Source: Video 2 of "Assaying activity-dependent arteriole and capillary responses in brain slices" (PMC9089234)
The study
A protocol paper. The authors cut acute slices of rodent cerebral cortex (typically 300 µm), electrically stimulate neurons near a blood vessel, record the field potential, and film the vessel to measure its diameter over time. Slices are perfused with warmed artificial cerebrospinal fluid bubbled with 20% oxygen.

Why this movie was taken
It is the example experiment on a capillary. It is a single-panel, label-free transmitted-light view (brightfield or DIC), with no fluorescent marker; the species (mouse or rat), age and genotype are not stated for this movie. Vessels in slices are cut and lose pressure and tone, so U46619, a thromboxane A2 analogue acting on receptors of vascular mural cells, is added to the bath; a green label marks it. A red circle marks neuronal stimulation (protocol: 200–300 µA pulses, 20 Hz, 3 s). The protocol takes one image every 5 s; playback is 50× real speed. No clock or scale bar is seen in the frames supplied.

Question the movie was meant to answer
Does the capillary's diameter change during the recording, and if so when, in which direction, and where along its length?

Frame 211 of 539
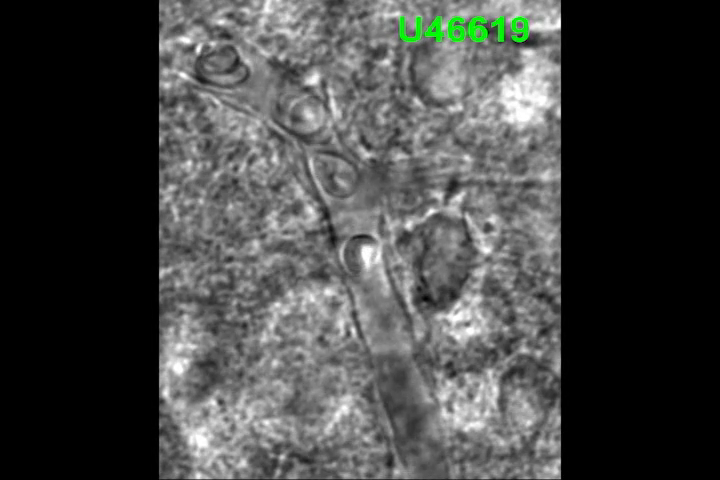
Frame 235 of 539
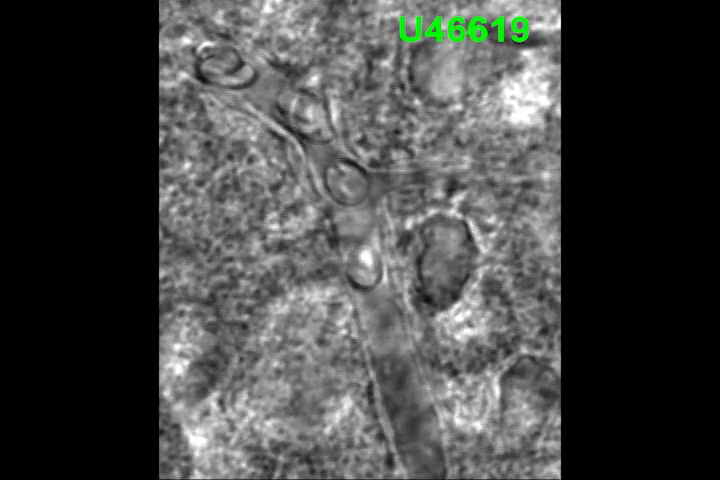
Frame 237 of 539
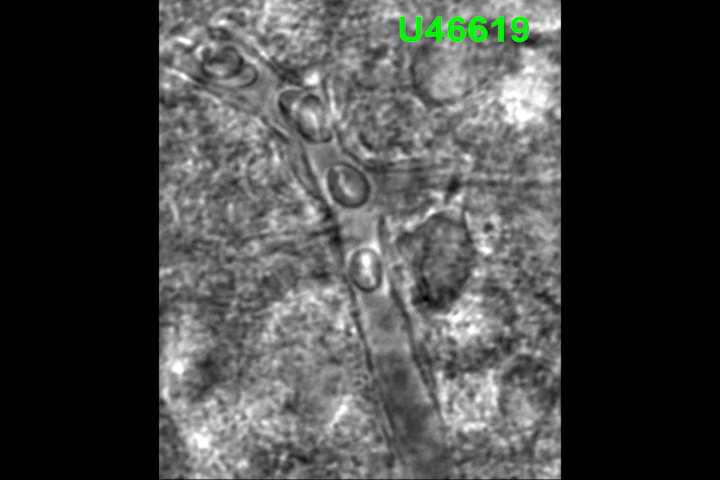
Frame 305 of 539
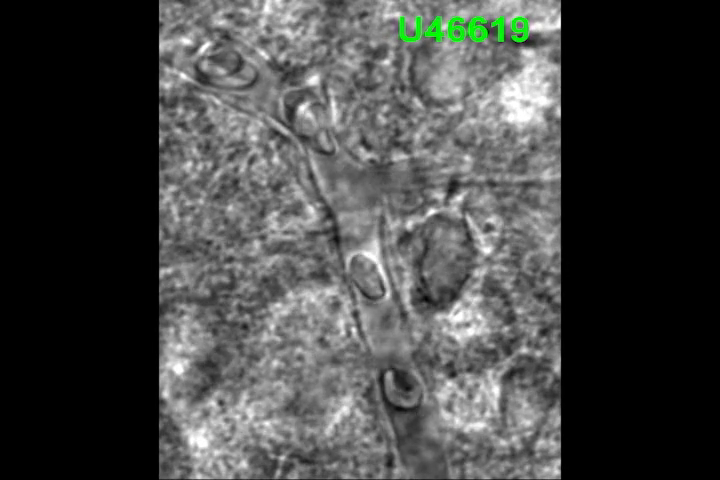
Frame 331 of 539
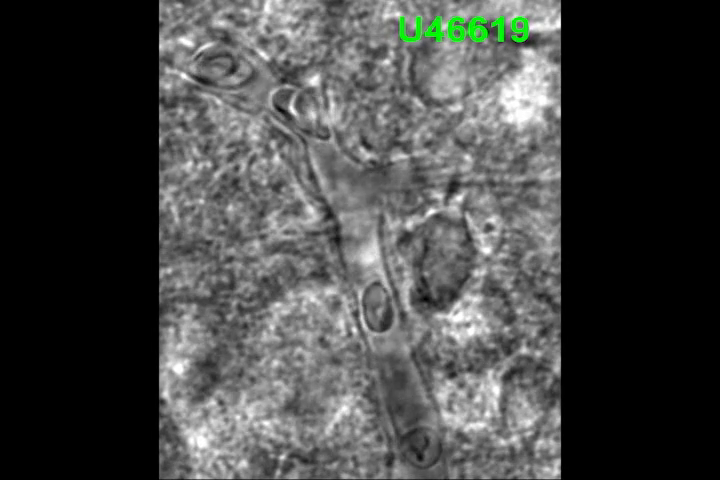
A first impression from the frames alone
The gap between two neighbouring red cells stretches and then only partly closes, so they do not move as one rigid fluid column. Seen (estimated by eye from the contact sheets): the two trunk cells start about 1.5 cell diameters apart, about 2 apart by frame 237, about 3 by 331, nearly 5 when a lower cell re-enters by 385, and about 3 at the end. Established: in an unbranched tube of constant calibre, freely carried cells should keep nearly constant spacing. A tube narrowing between them spreads them apart, and a widening one draws them together. Inference: the early stretching roughly fits squeezing of the lumen. It continues after the visible walls plateau and both cells lie below the branch, which points to narrowing out of plane, a hidden side opening or slip of one cell near the wall. During the first backflow the upper cell rises quickly while the lower one has made little net progress from its last visible position; later the lower one moves further. Cell spacing could therefore be a local volume gauge more sensitive than wall diameter. The notes treat mainly the final closing of the gap.

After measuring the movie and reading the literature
Two drifting red cells separate, then partly regroup
In one brain capillary that tightens and relaxes, the gap between two drifting red cells grows to about three and a half times its starting length and then shrinks only part-way, but the biggest jump happens while one cell is out of view, so its cause, and even whether the same cell came back, is unknown.

Two red cells in a capillary trunk are carried downwards as U46619 constricts the vessel and come back after stimulation. The first reader said the gap between them stretches and only partly closes. In this one pair and one excursion it does, with a caveat that comes first: the lower cell leaves the field at about frames 343-377, and whether the same cell returns cannot be tested.

The gap is 59 px at frame 1, about 80 at 211, 132-150 at 331-335, 208-217 at 378-387 and 120 at the end, with a cell about 38 px long. Drift is at most 1.4 px. Stretching begins before frame 211, while the trunk is not yet narrowing. With the upper cell at the same place, the gap is nearly twice as long on return as on the way out. That jump, from about 130 to 217 px, happens unseen.

Can wall movement explain it? The measurable trunk narrows by about 13% and recovers. For the outward leg the answer is perhaps: most of the stretch between the cells lies in the lower trunk, where walls could not be traced, and a width of 34-39 px there would conserve volume. I withdraw my earlier statement that calibre is excluded there. For the return leg it is no, if it is the same cell: from frame 395 the measured section alone holds more volume than lay between the cells at 264 or 281. A fixed out-of-plane narrowing alone should be reversible and would not give a loop. The reader's other suggestions, a side opening or slip, survive untested. Spacing as a volume gauge is not supported.

The later closing looks ordinary. From 387 to 405 both cells move almost equally, which speaks against a steady slip difference. From 405 the upper cell slows at the branch mouth beneath a cell lodged at the neck while the lower one keeps rising. That jamming and branch flow cause this is inferred.

In Video 1, an arteriole, one pair followed by eye goes from about 76 to 160 px, so changing spacing is not unique to this capillary; the loop itself was not replicated.

The source passages and figures examined report neck diameter only. The nearest paper opened, PMC11480766, describes red cells lingering at a microchannel branch and then travelling near the wall. I found no report of pair spacing in slices. A wider field that keeps the lower cell in view, with a dye-filled z-stack, would settle the matter.

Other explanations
1. Calibre change or taper explains the outbound stretch. For: width falls 13%, and a modestly narrower lower trunk suffices. Against: stretching begins before trunk narrowing, and from 264 to 335 measured width falls only 44.1 to 42.7 px. About 35% as the main cause of the 264-335 part; under 5% for the loop if it is the same cell.
2. A different lower cell returns. For: out of view exactly when the gap jumps; internal folds differ before and after. Against: no second lower cell is ever seen in the field. About 30%; it would remove the loop and leave the outbound and closing changes.
3. Opening or cut end below the field (s over 370), or another unseen source or sink. For: both cells were below the visible branch during the jump. Against: not seen. About 25% for the jump.
4. Slip or sticking of a cell near the wall or floor. For: cells are narrower than the lumen, U tracked at w about +12 on return against +4 outbound. Against: L's shift is small (+2 to -3), background may bias w, depth unknown, and from 387 to 405 the two cells move nearly equally. About 35% for the jump.
5. Fixed out-of-plane narrowing alone. Can fit the outbound stretch; against: should be reversible, so cannot give the loop. Under 5% for the loop.
6. Tracking, drift or refocus artefact: drift at most 1.4 px against a change over 140 px. Under 2%.

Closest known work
Nearest opened: PMC11480766 (keyword passages): red cells lingering at a microfluidic bifurcation at low haematocrit, then travelling near the distal wall. Same: sparse cells, delay at a branch, off-centre travel. Differs: artificial network, no constriction, no reversal, no pair gap. Left as new: one pair's gap followed through constriction and reversal in a slice capillary.
PMC5114676 (abstract opening only) and PMC7571285 (abstract opening only): red-cell partitioning at branches and under local dilation, population level, in vitro.
PMC9225307 (opened by keyword): no red-cell passages.
PMC1761848: tried, not available.
Eight searches returned no paper on pair spacing in slices.

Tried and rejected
Drift and refocus as source: too small. My own first claim that calibre is excluded throughout: withdrawn for the outbound leg after the bound; kept for the return leg only. Closing-up of cells late in Video 1: withdrawn, cells could not be followed reliably. Auto-tracking alone: biased by the neck cell late on, so read by eye. Wall tracing below s 250: tracker jumped between features, discarded. Identity of the returning cell from its folds: inconclusive.

